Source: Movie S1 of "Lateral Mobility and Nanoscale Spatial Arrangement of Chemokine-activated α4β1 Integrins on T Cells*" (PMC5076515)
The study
The authors use single particle tracking and superresolution imaging on Molt-4 cells, a human T cell line, to ask how the adhesion receptor α4β1 integrin moves and is arranged in the membrane, with and without activating stimuli (the chemokine CXCL12, the ligand VCAM-1, Mn2+).

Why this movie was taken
It is the representative recording of the untreated condition. The cell is spread on poly-L-lysine-coated glass in RPMI medium, with no stimulus added. Integrins are labelled at low density with a conformation-independent anti-β1 antibody (clone 18) coupled about 1:1 to quantum dots (QD655), so bright spots report individual labelled integrins; β1 in these cells is mostly α4β1. The cell itself is not stained. Single greyscale panel, apical side of the cell, oblique 488 nm illumination, 37 °C. Image area 25.6 × 25.6 µm (256 × 256 pixels); 62 Hz, 1000 frames, so about 16 s; about half the frames in the file seem to be repeats. No clock or scale bar is printed.

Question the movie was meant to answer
How, if at all, do individual α4β1 integrins move on the surface of an untreated T cell, and do they all behave alike?

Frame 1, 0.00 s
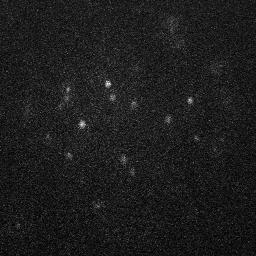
A T cell rests on polylysine, which holds it by charge rather than through integrin ligand, and the focus is on its upper, free membrane. There, α4β1 integrins span the bilayer: their headpiece can bind VCAM-1 outside, while their short tails can connect to actin through adaptors such as talin. From other work, circulating T cells keep most α4β1 in low-affinity conformations until chemokine signalling or ligand shifts them. A receptor free of the cytoskeleton should diffuse in the membrane; one tethered to actin or held in a small domain should stay nearly still. The movie asks how the integrins divide between these behaviours without a stimulus.

In this frame, roughly fifteen labelled β1 integrins, mostly α4β1, lie scattered, many of them microns apart, with a few in closer pairs and one short row. This spacing reflects sparse labelling, so it says little about true receptor clustering, and because the antibody ignores conformation, a spot does not report activation. The sharp spots are probably on membrane in focus; the hazy ones probably sit on surface curving out of focus, or are moving or unbound dots. Brightness also varies with focus and blinking, so it does not count integrins. Mobility cannot be judged yet.

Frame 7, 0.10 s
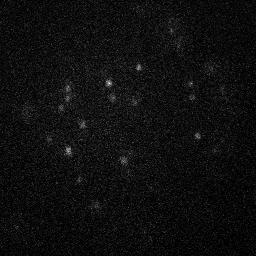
Most of the labelled β1 integrins barely move over this tenth of a second. The bright one in the upper pair, its partner and the one below the three-spot row stay within about 0.1 µm, and the row keeps its order. That would fit tethering to actin or confinement in small domains, but slow free diffusion would also cover little ground in 0.1 s, so immobility is not yet shown.

One integrin below the row may be more mobile: its spot holds its place, then lies about 0.5 µm away in the last 0.05 s. That is a large step for a membrane protein, so a rapidly diffusing receptor is possible, but so is one dot going dark as a neighbour turns on. Elsewhere several spots appear, and one near the cell's centre vanishes, too abruptly for binding or internalisation to be inferred; quantum-dot blinking is the likelier cause, since one spot goes dark and returns close by.

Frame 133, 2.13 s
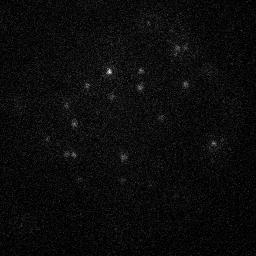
The integrins now divide into clearly different behaviours, so this resting T cell's membrane does not hold them all alike. In the upper pair, the brighter integrin, nearly still at first, wanders about 1.2 µm over 2 s, mostly after 0.8 s, while its partner, less than 2 µm away, flickers but stays put. Another integrin on the opposite flank travels about 1.7 µm toward the periphery. One near the cell's lower left holds within roughly 0.1-0.2 µm, which rules out drift of the whole cell as the cause.

The mobile receptors are probably diffusing free of actin, and the still ones tethered or trapped; neither link is visible here. An integrin just below the row shifts about 1 µm, lingers for around a second, then reappears lower, perhaps after transient confinement, though blinking leaves its identity uncertain. The row itself has broken up. Lower still, one elongated spot resolves into two integrins about 0.7 µm apart, so lasting clustering cannot be inferred.

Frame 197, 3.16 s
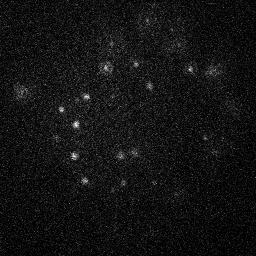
The split between mobile and still integrins persists, and the mobile ones look diffusive rather than driven. On the flank carrying the isolated integrins, one travels outward over about 1 µm, doubles back, and ends about 1.6 µm from its start; across the cell, another covers roughly 1.1 µm in the first half-second, then lingers within about half a micron. Pauses and reversals like these fit a random walk, perhaps with brief trapping by cortical actin or partner proteins, though so few steps cannot prove trapping.

Between them, one integrin blinks off and returns within about 0.2 µm of the same place, so its stillness outlasts the dark gap and probably reflects a tether or small domain. The brightest integrin shifts only about half a micron, but its spot gains a ring, suggesting it changed height along the curved membrane; tracking in two dimensions would then underestimate its path. The close pair from 2.13 s now shows as one spot, which could be approach or blinking, not demonstrated clustering.

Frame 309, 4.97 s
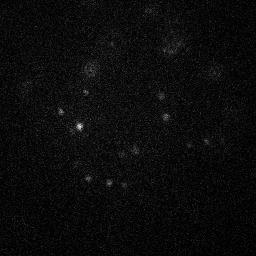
The integrins still behave in two ways, and a close approach between receptors again proves temporary. Two neighbours near the middle of the cell flicker and both go dark, then return within about 0.2 µm of their places 1.8 s earlier, so each is probably tethered or held in a small domain. On the inner flank, an integrin beside a near neighbour instead runs about 2 µm toward the cell's centre in roughly 0.5 s, then lingers within about 0.4 µm for another half-second before its dot goes dark. Probably it was diffusing free of actin and then slowed, though the overlap leaves its starting identity uncertain.

Below the middle pair, two receptors that were already about 1.3 µm apart at 3.16 s close until they appear as one spot for much of the time from about 3.4 to 4.0 s, then part to about 1.6 µm, so they were not lastingly bound together. The ringed integrin travels about 1.6 µm while its sharp centre comes and goes, as expected if it also changes height on the curved membrane. The spots look faint at the end only because each frame is displayed relative to its brightest spot; about as many receptors shine as before.

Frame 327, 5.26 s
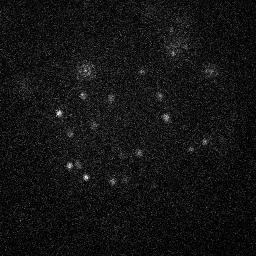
Over less than 0.3 s most integrins make only small displacements, and the number of shining receptors hardly changes, so nothing suggests that the cell delivers or removes them. One toward the cell's upper middle goes dark and twice returns within about 0.2 µm, as a blinking dot on a surface receptor would.

The brightest inner-flank integrin holds within about 0.2 µm, then vanishes in one step, which fits its dot switching off. The fainter receptors on either side, roughly 1 and 2 µm from it, remain, so these neighbours are separate labelled integrins. Below them, an integrin seems to jump about 0.6 µm, but two spots then shine together about 0.85 µm apart. The jump was therefore probably two receptors blinking in turn, which strengthens the same doubt about the fast step at 0.10 s.

Nearer the cell's middle, one integrin drifts about 0.4 µm while its flickering neighbour stays put, a difference consistent with mixed mobility but too brief to separate free diffusion from confinement.

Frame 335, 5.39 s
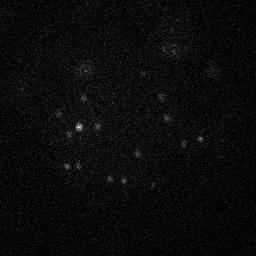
One fast-moving integrin now gives better evidence of mobility than the earlier jumps. In the close pair on the flank opposite the row, the receptor nearer the cell's middle advances inward about 0.9 µm in 0.13 s, through small successive steps rather than a single jump, so two dots blinking in turn are unlikely. Its partner goes dark briefly, then shifts about 0.5 µm the same way, while integrins just above stay nearly still, which rules out whole-cell drift. Independent free diffusion is probable, but local membrane movement could carry both.

The bright inner-flank integrin relights between its two neighbours and holds within about 0.25 µm as it brightens, supporting blinking rather than loss from the membrane. In the lower close pair, one integrin goes dark and returns within about 0.3 µm while its partner stays visible. Its stillness across the gap fits a tether or small domain, though the time is short.

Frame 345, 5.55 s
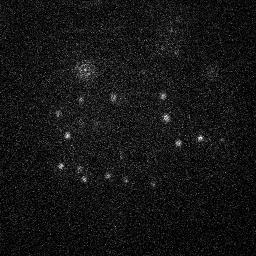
The integrin moving inward in the pair on the flank opposite the old row keeps going, covering about another 0.55 µm in small steps, while its partner shifts about 0.3 µm and returns. Their paths have parted, so local membrane movement carrying both, which I allowed at 5.39 s, looks less likely. About 1.4 µm in 0.3 s is also far faster than the roughly 0.1 µm/s or less of actin flow in spreading Jurkat T cells [PMC5778112], so free diffusion is the better explanation, even though a short random walk can look directed.

Two neighbours below the inner-flank group also diverge: one moves about 0.6 µm outward, mostly in one brief step, while the other stays within about 0.25 µm. That second receptor could be tethered, but 0.16 s is too short to exclude ordinary slow diffusion.

The brightest inner-flank integrin again goes nearly dark abruptly, while a receptor above it lights, fades and relights within about 0.1 µm. Both changes fit blinking rather than loss or delivery of receptors.

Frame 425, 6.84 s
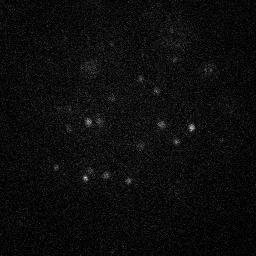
Mobile and still integrins go on sharing the membrane, and neighbours that approach part again. On the side with the most isolated integrins, one travels about 1.4 µm in small steps, mostly before 6.4 s, then slows, while the receptor beside it wanders about half a micron and returns. That contrast fits free diffusion against tethering or trapping, though the slowing could be chance.

Near the cell's middle, two integrins relight together and each keeps within about half a micron for roughly 0.9 s, probably confined; one then goes dark.

The bright inner-flank integrin also relights where it was and stays local, while a neighbour comes within about 0.8 µm of it, then sits about 1.1 µm away. The lower close pair merges into one spot and separates to about 0.9 µm again. Brief proximity or blinking explains both, so neither shows binding between receptors.

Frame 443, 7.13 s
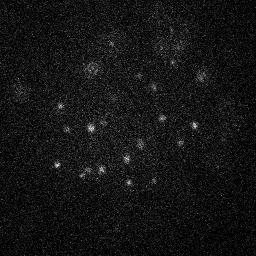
Over 0.3 s the integrins move by different amounts and in different directions, so the membrane is still not shifting as a sheet. Near the cell's middle, one integrin relights in a single step and keeps within about 0.25 µm, while its steady neighbour, about 2 µm away, stays within about 0.2 µm. Either could be tethered or confined, but a slowly diffusing receptor could cover as little in this time. By contrast, an out-of-focus receptor nearer the cell's edge moves roughly 1 µm, probably by free diffusion, though its blur makes that distance approximate and an unbound dot is possible.

On the side opposite that receptor, two integrins shine together about 0.6 µm apart, then appear as one spot by 7.03 s. They may have come together, or one dot may have gone dark; binding is not shown. The brighter integrin below them goes dark for about 0.1 s and returns about half a micron away. It therefore stayed on the surface while shifting locally, but this gap is too short to tell slow diffusion from confinement.

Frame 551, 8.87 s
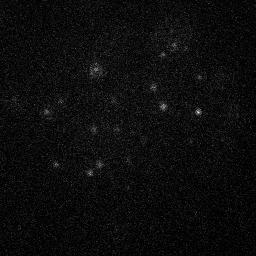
The clearest evidence yet is that adjacent integrins on this untreated T cell can move quite differently, and that one receptor can change. The receptor that wandered through the middle of the cell earlier now stops: for 1.7 s it stays within about 0.15 µm, scattering hardly more than the position error, while one 2-3 µm away moves about 0.8 µm one way, reverses, and ends some 1.8 µm back. This is not the receptor I called steady at 7.13 s, which itself drifts about half a micron here. The reversal fits free diffusion beside a receptor newly tethered or trapped. Two integrins farther out shift about 1.2-1.4 µm, partly in the same direction as its return, but the motionless one argues against the membrane carrying them all.

A bright receptor beyond them, across the middle, goes dark for roughly a second and reappears within about 0.4 µm, which suggests confinement outlasting the blink. In the lower group, integrins converge into one elongated spot and two then stand about 1.2 µm apart, so closeness again does not show lasting binding. The final frame looks dark only because each frame is displayed relative to its brightest spot, so it does not indicate integrin loss.

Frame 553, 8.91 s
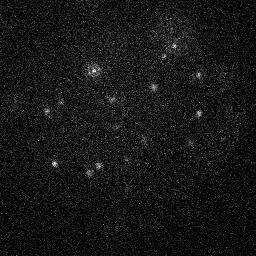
One bright integrin near the cell's middle most likely stays in the membrane while its quantum dot switches off: it vanishes in a single step of about 0.03 s, with no fading or sideways movement first. Internalisation or unbinding should rarely look this abrupt and is not needed to explain it. Its neighbour, about 2 µm away, stays lit within about 0.1 µm. A weaker integrin toward the opposite flank also disappears. The other receptors and the background look brighter at the same moment only because display brightness follows each frame's brightest spot, so they report no change in the membrane.

The remaining receptors shift only about 0.1-0.3 µm, too little in 0.03 s to separate slow diffusion, confinement and position error. The ringed integrin's sharp centre is about as strong relative to noise in both frames, so no height change is shown. The lower close pair stays about 1.2 µm apart, showing no new association.

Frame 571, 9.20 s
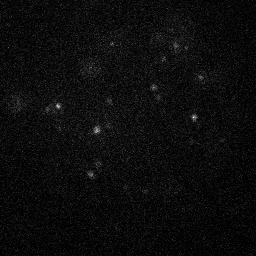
Several integrins again prove locally held across dark gaps. Near the cell's middle, the receptor that had already stopped fades, disappears for about 0.1 s, then relights within roughly 0.1 µm, so its stillness outlasts the blink. Both members of the lower close pair dim sharply together, then return within about 0.25 µm, still some 1.2 µm apart; slow diffusion could also keep them local over such a short gap.

A receptor that lights up between the inner-flank group and the lower pair lies within about 0.4 µm of the weaker one that vanished at 8.91 s, so it is probably the same integrin relighting. It then shifts about 0.6 µm in 0.2 s, a mobile-looking step. The bright integrin at the lower edge drifts about half a micron, then vanishes abruptly, most likely by blinking.

The ringed integrin's centre and the light around it weaken together, each to roughly 40-60%, over about 0.1-0.15 s. A single dot dimming or shifting focus would do this, whereas a second, focused dot blinking over a deeper one would lose the centre alone. The darker look of the last frame is display scaling, not receptor loss.

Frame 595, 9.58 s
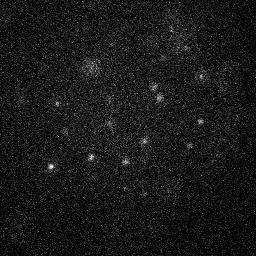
The lower close pair parts, showing again that neighbouring integrins are not lastingly coupled. The receptor nearer the cell's middle moves about 1 µm away through small steps in under 0.4 s, while its partner shifts only about 0.3 µm before going dark; their separation grows from about 1.2 to 2 µm by 9.45 s. This corrects my 9.20 s reading: the inner member's stillness across a dark gap was too brief to show tethering, and free diffusion, perhaps after transient confinement, now fits better.

On the opposite flank, an integrin travels about 0.8 µm, also in small steps, whereas the close pair just inward of it stays within roughly 0.2 µm, probably tethered or confined.

The bright receptor between the inner-flank group and the lower pair disappears within about 0.06 s, and two others across the middle light, go dark and relight within about 0.4 µm. Blinking therefore explains this turnover without internalisation or delivery of receptors.

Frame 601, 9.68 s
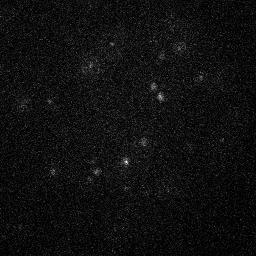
The apparent jump in the lower group is probably two integrins blinking in turn. The receptor nearer the middle dims in place as another lights about 1.9 µm farther out, and both are briefly visible together. The newcomer is probably the partner that went dark by 9.58 s, since that separation matches the last one measured, so it likely never left the surface. It then shifts about 0.5 µm in small steps.

Real movement probably appears on the same flank. One integrin travels about 0.8 µm outward, though a brief dark gap interrupts its path, and the bright one below it drifts about half a micron. The close pair across the cell and a receptor near the middle stay within about 0.15 µm. For the inner member of that pair this continues a hold of more than two seconds, so a tether or small domain is likely; for the others 0.1 s is too short to tell.

Two receptors on the far flank weaken and vanish. One was already fading in the frames before, suggesting blinking or defocus; internalisation need not be invoked, and the darker final frame is display scaling.

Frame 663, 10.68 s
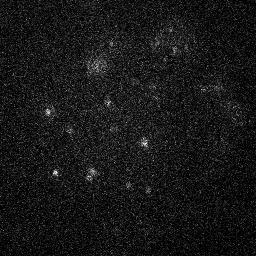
The difference between held and mobile integrins lasts for a full second here, long enough to make confinement more convincing. One receptor near the cell's middle stays within about 0.15 µm throughout, even across a dark gap at 10.18 s, so it is probably tethered to cortical actin or trapped in a small domain. An outer-flank integrin instead moves about 1.2 µm in uneven small steps, as slower free diffusion would allow.

The lower group also stays together: two or three integrins flicker within about 1 µm of one another without separating. They may share a confining region, but no binding is shown.

On the opposite side, two integrins about 0.8 µm apart give way to a single spot, which then lingers within about 0.4 µm. One dot may have gone dark, or the two may have converged. Near the middle, a receptor brightens by 10.34 s and is gone by 10.52 s; the one visible later, about 3.5 µm away, is probably a different integrin.

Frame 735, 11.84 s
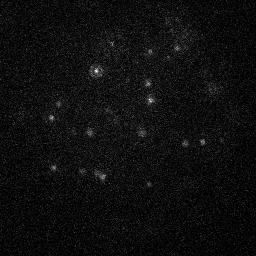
Neighbouring integrins still behave independently, and a cluster-like group now spreads out. In the lower group, receptors packed within about 1 µm at 10.68 s resolve into three spots spanning roughly 2 µm, so the shared confining region I suggested then looks less likely.

On the opposite flank, one integrin moves about 1.3 µm in 0.4 s and then slows, while the receptor that lights beside it stays within about 0.3-0.4 µm. This again fits free diffusion next to a tethered or trapped receptor, though the slowing could be chance.

Near the cell's middle, an apparent 1 µm step is probably two integrins lighting in turn, since both soon shine at those two positions. One sits within about 0.15 µm of where the stopped receptor of 7-9.7 s was held, remains there until about 11.6 s, then moves about 0.6 µm in 0.2 s. If it is the same receptor, its hold lasted some 4.5 s and ended, as a temporary tether or trap would.

The ringed integrin's haze tightens into a ring and sharp centre over roughly 0.8 s, and it comes to rest at about the same time. Such gradual refocusing fits a change of height on the curved membrane.

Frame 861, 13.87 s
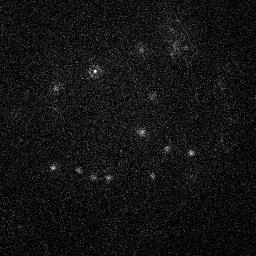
The ringed integrin, which wandered widely earlier, now appears locally held: it goes dark about seven times for 0.03-0.1 s, yet returns within about 0.15 µm each time over 2 s. Its sharp centre and ring vanish and reappear together, as one blinking dot would. The same receptor can therefore switch from wandering to staying local, perhaps through temporary actin tethering or trapping, though neither is visible. Because it stopped as its focus changed, it may instead have caught on a different part of the curved surface.

Just outward of the cell's middle, another integrin instead covers roughly 1.5 µm by 12.86 s, then slows before disappearing, as a mobile receptor might. Two farther out shift inward together by about 0.7 µm, keeping about 1.8 µm apart, then separate to 2.4 µm. Local membrane movement could explain that shared step, but coincident diffusion also fits.

On the opposite flank, two integrins lie within about 0.6 µm, appear as one spot for about 0.3 s, then shine about 1.2 µm apart. The lower group also spreads to about 3 µm, so proximity again does not show lasting binding.

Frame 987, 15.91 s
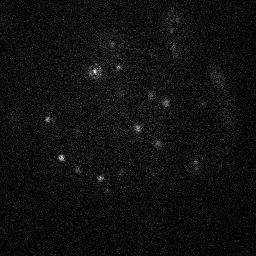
The untreated cell's integrins still move independently, but as the movie ends they look more like a range of mobilities than two clean classes. At one extreme, the ringed integrin stays within about 0.15 µm for another 2 s, about 4 s in all, as its centre dims and recovers, so it is probably tethered or confined.

In between, a bright receptor near the cell's middle wanders within about 0.9 µm and turns partly back. One at the lower edge moves about 1.3 µm inward despite a dark gap, while its neighbour strays about 0.7 µm and returns. These opposing paths fit slow diffusion, perhaps with transient trapping, better than whole-cell drift. Two integrins in the lower group approach to about 0.9 µm and part to 1.4 µm, again without lasting binding.

My earlier "held or mobile" split was therefore too sharp. The movie answers that integrins do not behave alike, but cannot show whether actin, partner proteins or conformation sets the difference.

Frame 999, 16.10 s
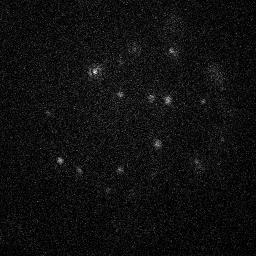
In this last 0.2 s the integrins keep their differing mobilities, and no new association appears. The ringed integrin dims to a faint haze and recovers within about 0.1 µm, so it is probably still tethered or confined. A receptor below the cell's middle stays within about 0.2 µm, but that is too brief to show a tether. The outer-flank integrin instead shifts about 0.6 µm in small steps, mostly one way, as a slowly diffusing receptor could.

The bright receptor at the lower edge seems to jump about 2 µm inward, but a weak spot was already present at the new position while the first still shone. Two integrins blinking in turn explain this better than movement.

The receptor near the middle, which had been wandering, goes dark, returns about 0.2 µm away, shifts slightly and goes dark again. This supports blinking over loss from the membrane, but the gap is too short to separate slow diffusion from confinement.

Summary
Α4β1 integrins sit in this T cell's free upper membrane, away from the polylysine. From other work, they can diffuse there or be slowed by actin linkage, partner proteins or small domains. With no stimulus, their mobilities differed throughout. By 2.13 s some had moved 1-2 µm, while one in the upper pair kept within about 0.2 µm of its place for some 7 s. Between 5.26 and 5.55 s one advanced about 1.4 µm in small steps as its partner took another path. One receptor wandered about 3 µm, then stopped near 7.1 s and stayed within about 0.15 µm past 9.7 s while a neighbour moved and reversed. The ringed integrin also wandered, then stayed within about 0.15 µm for roughly 4 s. Receptors met and parted repeatedly, with no demonstrable lasting association. Abrupt losses with returns nearby are mostly quantum-dot blinking, and frame-wide brightening or dimming is display scaling; I saw no clear internalisation or delivery of receptors. Neighbours' displacements are uncorrelated overall, so neither whole-cell drift nor a shared membrane flow explains the differences.

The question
Integrins on this untreated cell do move, and they do not all behave alike. Most wander: half-second stretches of the sharper spots give apparent diffusion coefficients around 0.1 µm²/s, the middle half between about 0.06 and 0.2. A small tail, about 3% of those stretches, is as still as the position error allows, which one uniform diffusion rate would not produce. Receptors can change from wandering to held. The movie answers this partly, best at 2.13, 5.26-5.55, 7.1-11.6 and 11.84-15.91 s. These figures are approximate: blinking and crossing paths break identities, and motion in height is missed. Stillness for a few tenths of a second is expected even of a diffusing receptor. One cell cannot represent the population. Nothing here shows whether actin, partners or conformation sets mobility, or what CXCL12 would change.

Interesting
1. A sharp receptor near the cell's middle wanders for 7 s, stops at about 7.1 s, and leaves the spot at about 11.6 s if the dot relighting there after a dark gap is the same one. This looks like a temporary anchor. LFA-1, another T-cell integrin, switches between a faster and a cytoskeleton-slowed state [PMC2768823]. Confidence is good for the stop, moderate for the release. Test with non-blinking labels and talin knockdown or latrunculin; fewer or shorter holds would support actin anchoring.

2. The ringed integrin stops at about the same time as its focus changes, between about 11 and 11.8 s. It may have caught on a differently sloping part of the membrane rather than simply binding actin. Its ring is narrower than that of dots lying off the cell, so it is probably not at their depth. Confidence is moderate. Test with three-dimensional tracking.

3. Several faint dots near the periphery never move, and they share a wide faint ring with equally fixed dots beyond the cell's edge. They are probably labels stuck to the coated glass, so counting them would inflate the immobile fraction. The mobile haze around them may still be integrins on sloping membrane. Confidence is moderate. Test by imaging a cell-free area and a focal stack with a membrane stain.

